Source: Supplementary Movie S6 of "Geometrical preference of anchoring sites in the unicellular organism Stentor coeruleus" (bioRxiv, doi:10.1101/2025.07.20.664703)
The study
The authors put single Stentor cells, collected from a river in Japan and kept in culture, into thin agarose chambers with walls of different shapes (corners of different angle, depth and curvature, and channels). They film how the cells swim and where they attach.

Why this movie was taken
It is one of a set showing a cell meeting corners of different shape; this one is a 90-degree corner. The authors chose it from periods they class as wall-following. The cell is untreated and unlabelled, seen as a dark body in brightfield under dim red light, so there are no marker colours. Single panel. The faint lines meeting low in the frame are probably the chamber walls, but no label says so. Recordings were made at 4 frames per second and the movie plays at 2× speed; the real time between the frames of this file is not stated and no clock is printed. Scale bar (white) 0.5 mm.

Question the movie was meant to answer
How does the cell move and interact with the wall at a 90-degree corner?

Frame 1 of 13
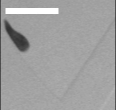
Stentor coeruleus is a single giant cell. At its broad anterior end, a band of fused cilia (the membranellar band) encircles the feeding area, and the body narrows to a posterior holdfast with which the cell can anchor itself. In Stentor generally, rows of body cilia drive swimming with the anterior leading, while contractile myoneme fibres beneath the cortex can shorten the cell within milliseconds. Attached cells stretch into a trumpet and filter-feed, so a swimmer must at some point choose where to settle. The chamber asks how one cell, without a nervous system, handles a wall that turns through 90 degrees: whether it follows the wall, turns away, backs up or stops.

Here the cell is probably swimming along one wall toward the corner. Its body is a tapered club about 0.35 mm long, neither balled up by contraction nor drawn out into a feeding trumpet. The blunt end, presumably anterior, faces the corner, and the straighter flank lies along the line of the faint left wall, as expected of wall-following. Cilia are not resolved, and a single frame cannot show motion, so the direction of travel, and whether the tail tip is free or attached, remain to be tested.

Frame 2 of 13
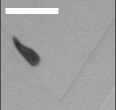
The cell is swimming forward along the wall, blunt end first, which settles the direction of travel and supports that end being the anterior. Tail tip and front both advance about 0.17 mm, roughly half a body length, so the holdfast is free rather than anchoring a stretching cell. The body keeps its length and tapered shape, so the advance owes nothing visible to myoneme contraction or extension. Beating cilia, which are not resolved here, must be supplying the thrust.

The first wall is a shallow arc, concave toward the chamber, and the cell's axis turns about 5 degrees with it. The straighter flank stays about 0.01 mm from the wall while the axis points roughly 5-10 degrees into the chamber. The cell nevertheless travels parallel to the local wall, so this is wall-following rather than a straight swim. Steric contact and near-wall flow could hold and steer it without active sensing; a mechanosensory contribution cannot be excluded. Free-swimming Stentor generally roll about their long axis, yet the bulging flank still faces the open chamber. Rolling may be suppressed at the wall, or the cell may have completed whole turns between frames. It has not yet reached the corner.

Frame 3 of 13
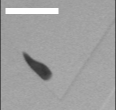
The cell keeps cruising along the wall at a steady pace, with no sign yet of reacting to the corner. It again advances about 0.17 mm, matching the previous step if the frames are evenly spaced. Its front now lies roughly 0.2 mm from both the corner and the facing wall, so any response to that wall has not visibly begun at this range. A mechanosensory response to direct touch would have to wait for contact, whereas flow reflected from the wall could act slightly earlier.

Body length and club shape are unchanged, pointing to sustained ciliary thrust without visible myoneme contraction. The cell turns by another 4 degrees or so as the wall curves, keeping its flank about 0.01 mm from it and its axis tilted slightly into the chamber. A swimmer holding a straight course would have met this concave wall at a growing angle, so contact or near-wall flow, or active steering, is continuously turning it. The bulge faces the open chamber for a third frame, so suppressed rolling now looks more likely than whole turns between frames, though regular sampling could still hide them.

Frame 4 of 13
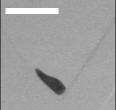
The cell has swum into the corner without visibly slowing, so proximity alone has not triggered avoidance. It advances about 0.19 mm, slightly more than before, and its front now lies within roughly 0.02 mm of the facing wall. Stentor's membranellar cilia are generally about that long, so they may already be brushing the agarose, although neither cilia nor contact is resolved.

The body keeps its length, near 0.35 mm, and its heading to within a few degrees. There is no sign of myoneme contraction, backing by ciliary reversal, or a turn. The straight flank still lies along the first wall, with the bulge toward the open chamber, again favouring suppressed rolling.

The anterior outline has become more angular, with a blunt face toward the second wall and a small point on the chamber side. This could be the rim of the feeding area coming into profile after a slight roll, or a first deformation against the wall; this frame cannot distinguish them.

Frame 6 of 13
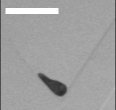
The cell has stalled in the corner: its anterior now meets the second wall, with no gap left at image resolution, but it has neither backed away nor clearly turned. The front first noses about 0.03 mm deeper toward the vertex, then shifts about 0.02 mm back along the second wall, so it gains almost nothing overall. The tail tip still moves forward, about 0.03 mm and then 0.01 mm. The holdfast is therefore probably not anchored.

With the rear catching up, the body shortens by about 7%, its anterior becomes about a tenth broader and its tail tip blunter. Continued ciliary thrust could be pressing the soft cell against the agarose, or the myonemes may be shortening it modestly; a tilt out of the focal plane could add to the effect. This is far from Stentor's rapid, all-or-none contraction into a ball.

The anterior passes from angular to notched and then rounded, and its darkest region, possibly the oral pouch, moves from the chamber side to the side facing the first wall and vertex. This fits a partial roll or a re-tilting of the oral apparatus, so the orientation held during the approach is not kept in the corner. The straight flank remains along the first wall while the front swells toward the chamber side, possibly an early step in turning, though the axis has scarcely rotated.

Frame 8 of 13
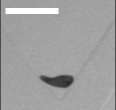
The cell is now turning out of the corner toward the open chamber, without first backing up. Its anterior swings roughly 30 degrees and travels about 0.12 mm along the second wall, while the tail tip creeps forward only about 0.03 mm. The turn therefore pivots near the rear, although the holdfast's slow advance argues against firm anchorage. The earlier swelling toward the chamber was probably the start of this turn.

The body also bends: its tail still follows the first wall, while its front slides across the second. Length stays near 0.32 mm, so there is no whole-cell contraction. Oblique wall contact could convert ciliary thrust into sideways sliding; uneven ciliary beating or one-sided myoneme shortening could contribute, and these frames cannot separate them.

A dark anterior patch, possibly the oral pouch, stays on the corner-facing side, suggesting little rolling. If so, the cell is turning away from its oral side, as in Stentor's classic avoiding response, but without visible reversal.

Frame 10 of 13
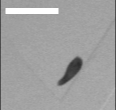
The cell has redirected itself along the second wall and is swimming forward again, so the corner has delayed and steered it without trapping it. Its axis swings about 50 degrees, most of that in the second half of the interval, and ends within roughly 10 degrees of the second wall. The tail tip first slides about 0.05 mm along the first wall, then comes free and moves about 0.14 mm. That release rules out lasting holdfast anchorage during the turn.

Body length stays near 0.32 mm and the bend relaxes, consistent with sustained ciliary thrust and an elastic body straightening as wall constraint eases; active myoneme relaxation could contribute. Neither end visibly retreats, which weakens my comparison with the classic avoiding response and favours steering by contact, although asymmetric ciliary beating remains possible.

The dark, possibly oral patch still faces the second wall, suggesting little net roll. The mid-flank lies at the wall line, while the front stands slightly clear, so whether the cell will keep following this wall is not yet settled.

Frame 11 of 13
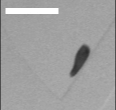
The cell is cruising out of the corner along the second wall, with propulsion largely recovered. Both ends advance about 0.13-0.15 mm, roughly three-quarters of the approach step if frames are evenly spaced. The tail tip now moves about as far as the front, so the whole cell is travelling rather than pivoting, again with no sign of holdfast anchorage.

The axis rotates about another 10 degrees, passing parallel and ending tilted about 7 degrees into the chamber. The flank lies within about 0.015 mm of the wall along nearly its whole length, while the leading tip stands about 0.08 mm off. This is much the posture in which the cell followed the first wall, with flank to the wall and axis slightly outward, so the overshoot past parallel looks like a return to its wall-following pose. Elastic recoil of the bend may have carried the rear toward the wall, though uneven ciliary beating could also add turning. Length stays near 0.33 mm, so no whole-cell contraction is involved.

The dark, possibly oral patch still faces the wall, again suggesting little net roll.

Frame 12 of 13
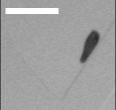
The cell has settled into steady swimming along the second wall, almost back to its approach pace, which supports a corner passage that redirected it without lasting inhibition of ciliary thrust. Front and tail both advance about 0.16 mm, compared with 0.17 mm before the corner if frames are evenly spaced. Length and club shape are essentially unchanged, so neither whole-cell contraction nor anchorage is involved.

The body still points some 8-10 degrees into the chamber, yet it travels within a degree or two of parallel to the wall, as it did along the first. Its flank stays within about 0.015 mm of the wall, so the tilt is part of how this cell follows walls rather than the start of a departure. Net thrust may not lie along the visible axis of this asymmetric cell, or near-wall flow may offset the outward heading; active ciliary steering remains possible. The dark, possibly oral patch still faces the wall, again suggesting little net roll. An oral apparatus tilted toward the wall would be one source of such asymmetry, but it is not resolved here.

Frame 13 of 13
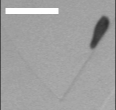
The cell holds a stable wall-following course away from the corner, and the movie ends with no sign of departure or attachment. Front and tail each advance about 0.16 mm, matching the previous step, so ciliary thrust has levelled off near its approach value. Length and shape barely change, again without whole-cell contraction or anchorage.

The body keeps its tilt of 8-10 degrees into the chamber, yet travels parallel to the wall with its flank about 0.01 mm from the line. That tilt, pace and distance closely match those along the first wall, so the cell has resumed the same gait. A steady posture on both a curved and a straight wall suggests a balance between asymmetric thrust and near-wall forces, though active steering could also maintain it. The dark, possibly oral patch still faces the wall, suggesting little net roll.

Overall, this cell met the corner by stalling, bending and sliding onto the second wall, without visible backing. Contact and continued thrust may suffice to explain that; one passage with unresolved cilia cannot exclude sensory control.

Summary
A swimming Stentor is driven by cilia beating over its surface, while cortical myonemes can shorten it and a posterior holdfast can anchor it. Here the cell swam anterior first along one wall (frames 1–4), advancing about 0.17 mm per frame without visibly slowing before the corner. That wall is a shallow arc, and the cell's axis turned about 13 degrees with it while its flank stayed about 0.01 mm away. Its front then met the second wall and stalled while the rear kept creeping forward, so the body shortened slightly and swelled, and its darkest anterior region changed sides (frames 4–6). The anterior next swung toward the open chamber and slid along the second wall while the tail still followed the first, bending the cell (frames 6–8). The tail came free by frame 10, and the cell straightened. It swam along the second wall to the end, at about 0.16 mm per frame. I saw no backing, whole-cell contraction or anchorage. Frame spacing is unstated. If these are consecutive 4-per-second images, the passage lasted about 3 s at roughly 0.7 mm/s outside the corner, but that is a guess.

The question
The movie answers partly. It clearly shows how this cell moves: it follows one wall into the corner (frames 1–4), stalls briefly (4–6), bends and pivots along the second wall (6–10), then leaves beside that wall (11–13) in nearly the posture in which it arrived. The corner redirects the cell without trapping it or prompting attachment. The mechanism is not shown. Continued thrust against a rigid wall may be enough. In other ciliates, body shape together with cilia that stall on touching a surface produces sliding along it (PMC6284593). In this movie cilia are unresolved and contact is seen only to about 0.01 mm, so asymmetric beating or mechanosensing remains possible. Because the first wall curves, the lines meet at about 80 rather than 90 degrees at the vertex in this file, so angles are approximate. One passage cannot show what is typical.

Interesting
1. The cell leaves about 5% shorter than it arrived (0.33 versus 0.34–0.35 mm), with a blunter tail (frames 1–4 versus 11–13); the change begins at contact (frame 5). Contact may have triggered modest, lasting myoneme shortening or holdfast retraction; tilt could mimic this. It is unlike the contraction in Movie S11, where a cell colliding with a corner shrank to about half its length. Confidence: moderate in the change, low in the cause. Test: side-view imaging, with myoneme calcium blocked or recorded.

2. The cell keeps its axis tilted roughly 5–10 degrees into the chamber while travelling parallel to both walls (frames 1–4 and 11–13). Near-wall flow may balance asymmetric thrust. The authors' movie legends describe a wall-following cell with a tilted oral apparatus, and a model swimmer with a tilted oral plane that moves along a surface where a symmetric one reflects off. Confidence: moderate in the tilt, low in the cause. Test: particle-tracked flow around many cells, compared with a model lacking sensory feedback.

3. Rolling appears suppressed along each wall: the bulge always faces the chamber, and the darkest anterior region, possibly oral, holds one side in frames 1–4 and the opposite, wall-facing side in frames 5–13. It switches once, on contact, as a partial roll or oral re-tilting would do. In Movie S10 a steadily swimming cell switches sides about every three frames, so rolling is detectable at similar sampling if the frame rates match. Confidence: moderate in suppressed rolling, low in what switched. Test: high-speed imaging of cortical stripes during wall contact.

